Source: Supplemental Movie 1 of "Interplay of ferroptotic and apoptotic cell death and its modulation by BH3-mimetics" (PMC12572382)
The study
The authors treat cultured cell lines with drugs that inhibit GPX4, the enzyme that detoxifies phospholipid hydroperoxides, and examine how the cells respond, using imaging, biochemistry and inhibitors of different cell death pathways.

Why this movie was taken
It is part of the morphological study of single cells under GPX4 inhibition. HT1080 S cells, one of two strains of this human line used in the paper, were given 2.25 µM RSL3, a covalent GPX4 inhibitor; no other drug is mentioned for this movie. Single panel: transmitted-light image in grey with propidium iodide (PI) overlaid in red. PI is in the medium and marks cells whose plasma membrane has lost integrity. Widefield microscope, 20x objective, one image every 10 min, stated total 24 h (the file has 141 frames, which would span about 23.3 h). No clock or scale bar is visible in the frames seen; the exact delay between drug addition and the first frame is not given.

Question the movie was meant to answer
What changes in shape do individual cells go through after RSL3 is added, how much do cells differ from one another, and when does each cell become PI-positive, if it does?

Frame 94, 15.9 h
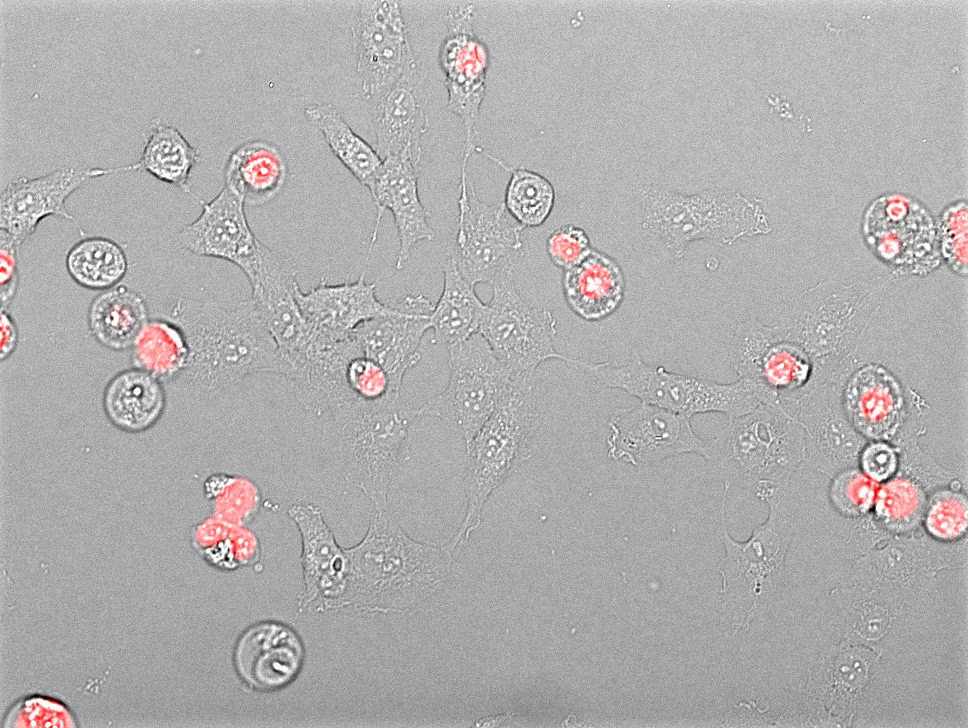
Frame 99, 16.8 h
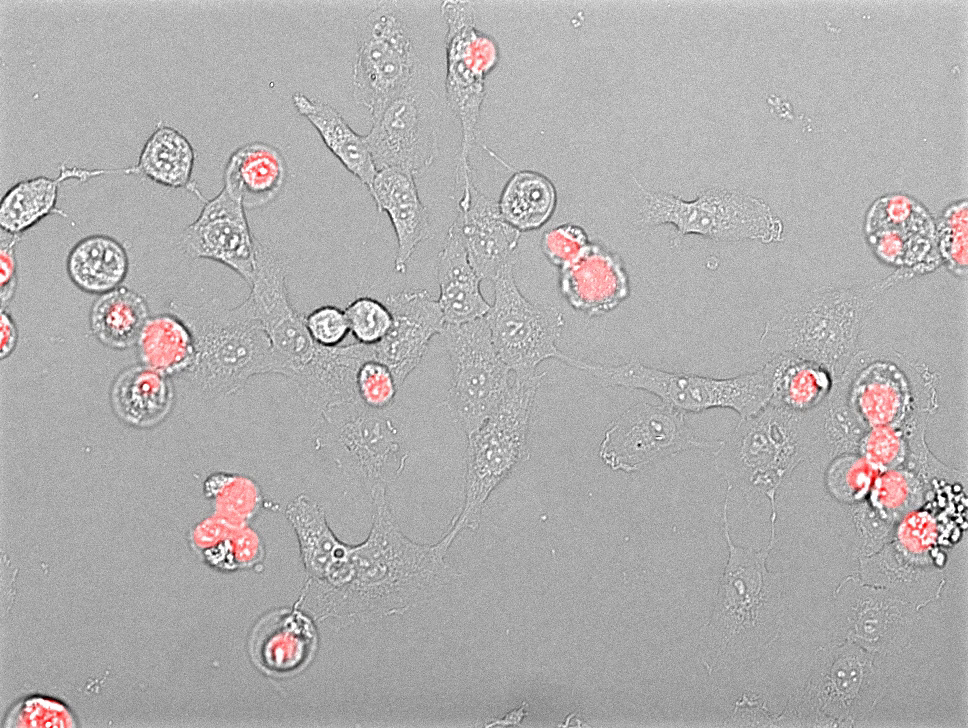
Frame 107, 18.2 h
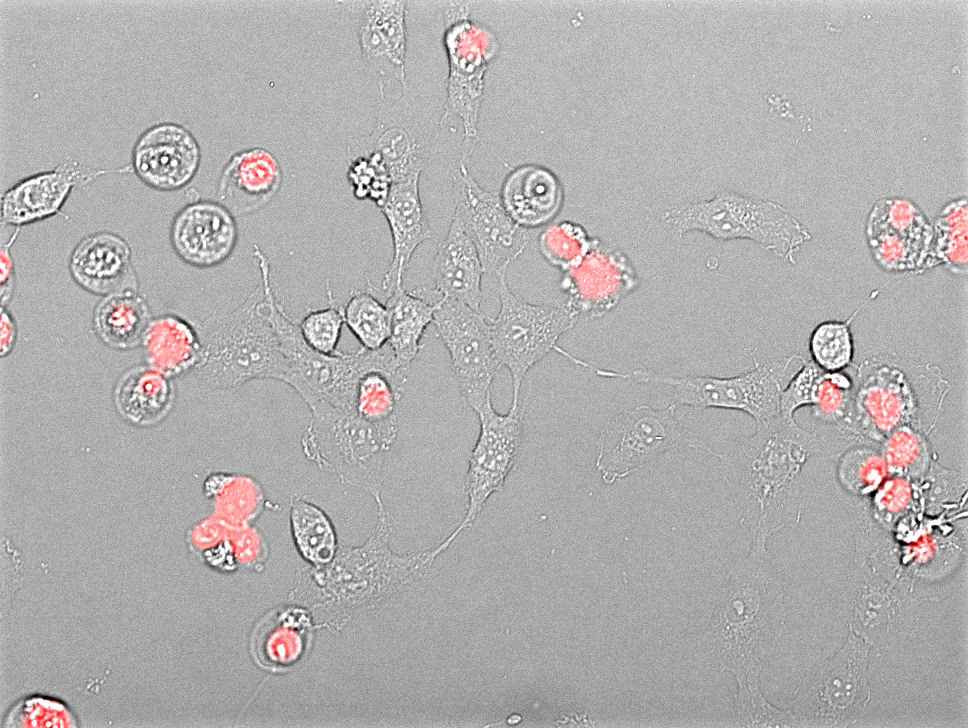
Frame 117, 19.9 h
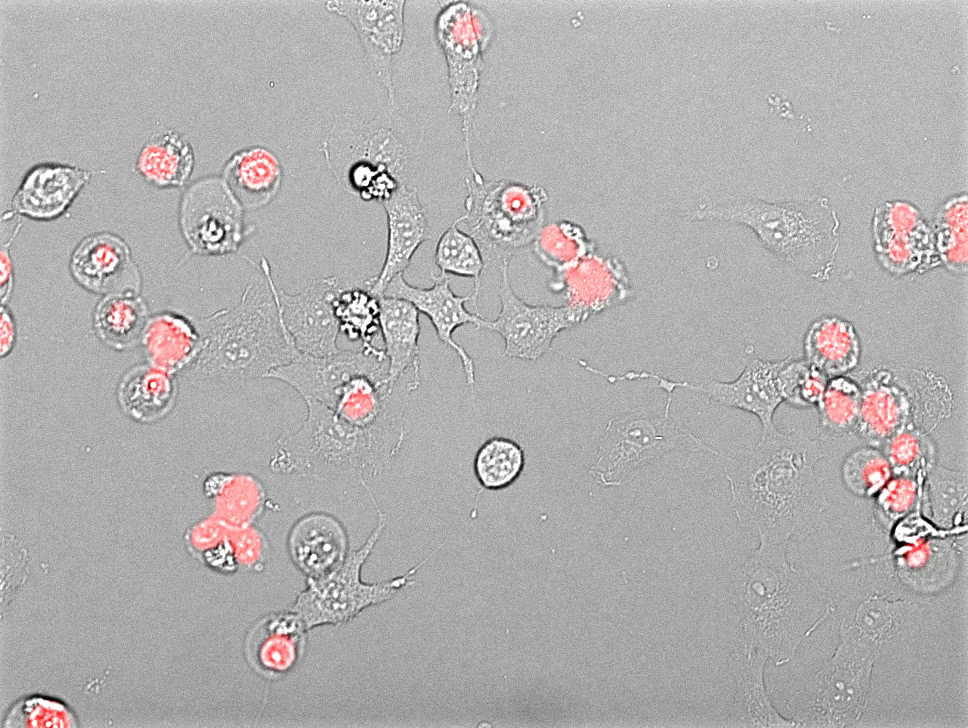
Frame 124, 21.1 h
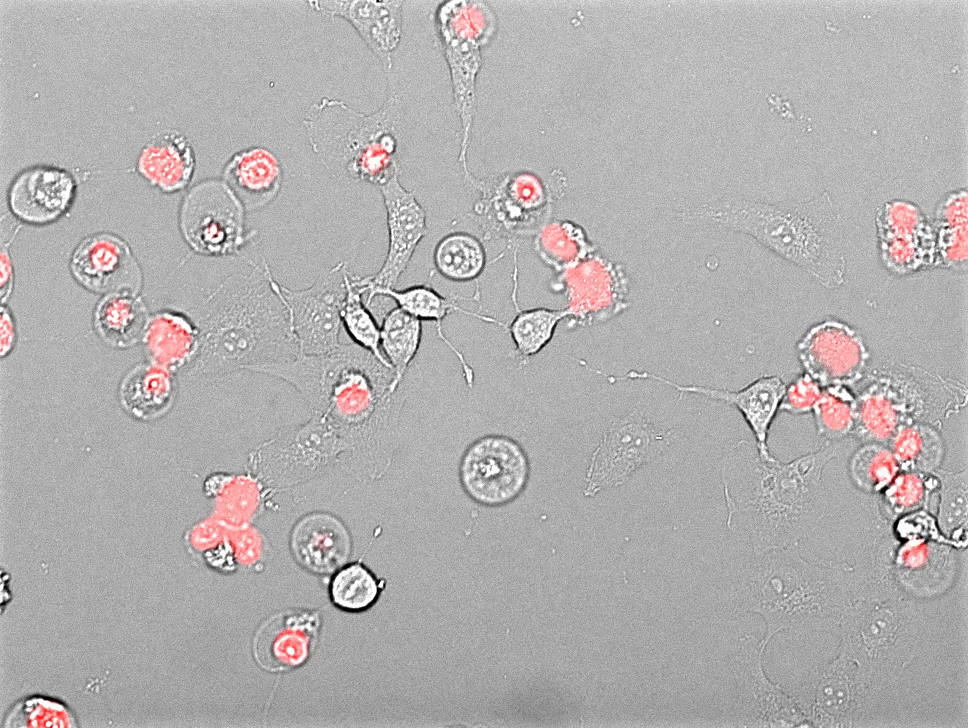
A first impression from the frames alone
After rupture, some nuclei expand and their PI-labelled material appears to spill out of the corpse; other nuclei stay compact. Frames: in the former teardrop cell, PI marks a limited nucleus at 19.9 h. The labelled area fills the granular rim by 20.6-21.3 h, then lies off-centre as a fuzzy cloud partly outside the rim at 22.6-24.0 h. The isolated sphere leaves a similar diffuse PI cloud beside its granular remnant from 21.9 h, and the central-island sphere's label grows between 15.9 and 16.5 h. The upper-left corpse, by contrast, keeps a small, sharply bounded nucleus for about 12 h after labelling. Knowledge: chromatin decondenses when ionic conditions change or histones are cleaved. Inference: there may be a post-rupture stage in which the nucleus opens and releases chromatin, and only some cells reach it. The notes followed cells up to PI entry and explained one cloud as dispersal or defocus. A second cell showing the same order makes that worth testing.

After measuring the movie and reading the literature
After bursting, some dead cells' nuclei swell open
In one movie of human tumour cells dying after the enzyme GPX4 was blocked, three cells whose ballooned body suddenly collapsed had nuclei that then expanded quickly, and in two of them the PI-stained material came to lie partly outside a broken cell shell.

No z-stack, nuclear reporter, DNase test or second movie exists here, so envelope opening and chromatin release stay untested. What can be seen is real. Of 18 PI-positive cells compared, three balloon into smooth spheres and then collapse as PI enters brightly within one or two 10-min intervals. Their nuclei then enlarge fast: about 1000 to 2400 px in the central-island cell (part is a touching neighbour), 1090 to 1990 px in the former teardrop cell and 880 to 1800 px in the isolated sphere. In two of the three, PI-stained material ends up partly outside a granular shell that has visibly opened. The transmitted channel alone shows the opening: a C-shaped remnant in one, a thinning, broken ring in the other. The teardrop corpse shrinks from 69 to 57 px at rupture and widens again to 70 px; the central-island shell recovers only slightly, so clear re-inflation is a single case.

The reader's contrast needs correcting. The 'compact' upper-left nucleus also grows, about 45% from f82 to f141. And 'spill' does not mean DNA lost: the isolated cloud dims by half, then recovers its summed signal.

Pure defocus fits poorly. In the one cell tested, blurring to the observed amplitude predicts a larger, rounder patch with edges more than twice as soft, and neighbours and debris stay sharp. Movement in z may still contribute, and an intact swollen nucleus pushed through a torn shell remains possible.

Does rupture mode decide nuclear fate? The three collapsed cells reach 1536-2732 px ten frames after PI entry, against 446-939 px in 11 gradual-leak or balloon cells, but classes were assigned after viewing and four cells were left out. Several results cut against it: of seven cells with large PI area at once, three did not stay enlarged, including one blebbed cell; the onset-area correlation is weak (p=0.052); and one cell swells without abrupt collapse. It is a lead only.

The paper scores swelling against blebbing and mentions spilled content; neither its text nor the figures opened describe this nuclear step. The nearest paper times nuclear-membrane rupture in RSL3-treated HT-1080 cells; chromatin swelling bursts neutrophils in NETosis; NINJ1 governs ferroptotic balloon collapse. Swelling of exposed nuclei is physically expected (established knowledge). I call it a new case of a known kind. Decisive tests: H2B and lamin reporters with z-stacks, DNase I, and NINJ1 loss or glycine.

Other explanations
1. Defocus, tilt or floating of an intact nucleus. For: the isolated cloud's amplitude dips (0.95 to 0.49) and recovers (0.79). Against: blurring f126 to the same amplitude predicts area 1998, edge width 5.7 px, solidity 0.96; observed 1440, 2.4, 0.88; dimming without blur gives 1200, 2.0, 0.96, so neither model reproduces area and ragged outline fully. Other corpses and the nearby speck hold focus. The blur test was done in 1 cell only, in 2D, on clipped data. Sole cause about 15%; contributor in the isolated cell about 40%.
2. Display clipping making a brightening nucleus look larger. For: most PI pixels clip; may explain part of slow growth in compact corpses. Against: shells move in transmitted light, clouds grow while dim. Sole cause about 5%.
3. An intact but swollen nucleus squeezed through a torn shell. For: round, sharp swelling in id22 and coherent swelling in the central-island cell. Against: notched, ragged, faded outlines in the two spill cells. About 30%.
4. Active NET-like enzyme programme: untested, no evidence here; about 5%.
5. Cell state (cell cycle, ploidy, caspase activity) rather than rupture mode sets nuclear size: not excluded; cells 13, 15 and 26 fit this as well.

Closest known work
Nearest: PMC12727941 (opened): RSL3-treated HT-1080; nuclear-membrane and plasma-membrane rupture timed in 25 cells by an actin reporter. Same line and drug, and nuclear rupture is already reported. Left as new: nuclear area growth after PI entry and PI material outside the shell.

PMC6138659 (opened): neutrophil chromatin swells, fills the cell and ruptures nuclear envelope and plasma membrane. Same: swelling chromatin pushing a shell open. Differs: expansion BEFORE membrane rupture; here AFTER PI entry, in a tumour line.

PMC10987646 (opened): NINJ1 in ferroptosis; balloon lost in wild-type, retained in Ninj1-/- macrophages; nuclear proteins released. Differs: no nuclear-area or chromatin-escape measurement in passages read.

PMC8167089 (opened): ferroptotic nanopores and osmotic bursting with PI kinetics. PMC9754625 (opened): glycine or NINJ1 loss preserves balloons in pyroptosis. PMC10657445 (opened): NINJ1 needed for dye uptake after RSL3. None describes this nuclear outcome in passages read.

PMC8458647 (opened): oxidised phospholipids help chromatin decondensation in NETosis, said to be distinct from ferroptosis. PMC9907214 (review, opened): extracellular chromatin, mainly NETs.

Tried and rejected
Integrated PI as DNA content: rejected, overlay clipped. Drift, duplicate frames, global focus loss: not found. Pure blur for the isolated cloud: does not match area, edge width and outline together; tested in one cell. Normalised rim gradient: noise-sensitive, replaced by edge width with added noise. Fixed-centre shell extents in the teardrop cell fell rather than rose because the corpse moved; the moving-centre diameter rose (f126 value 77.5 is an outlier). Central-island radius recovered only from 30.5 to 33.5, below its original 40, so re-inflation past the start is not general. Ghost radius of ids 5 and 21 fell; persistence there is visual only. Fast PI entry as predictor of expansion: 4 of 7, Spearman p=0.052, not supported. 'Upper-left nucleus is constant': rejected, it grows slowly. Ten literature searches gave no direct report, in open titles and abstracts only.

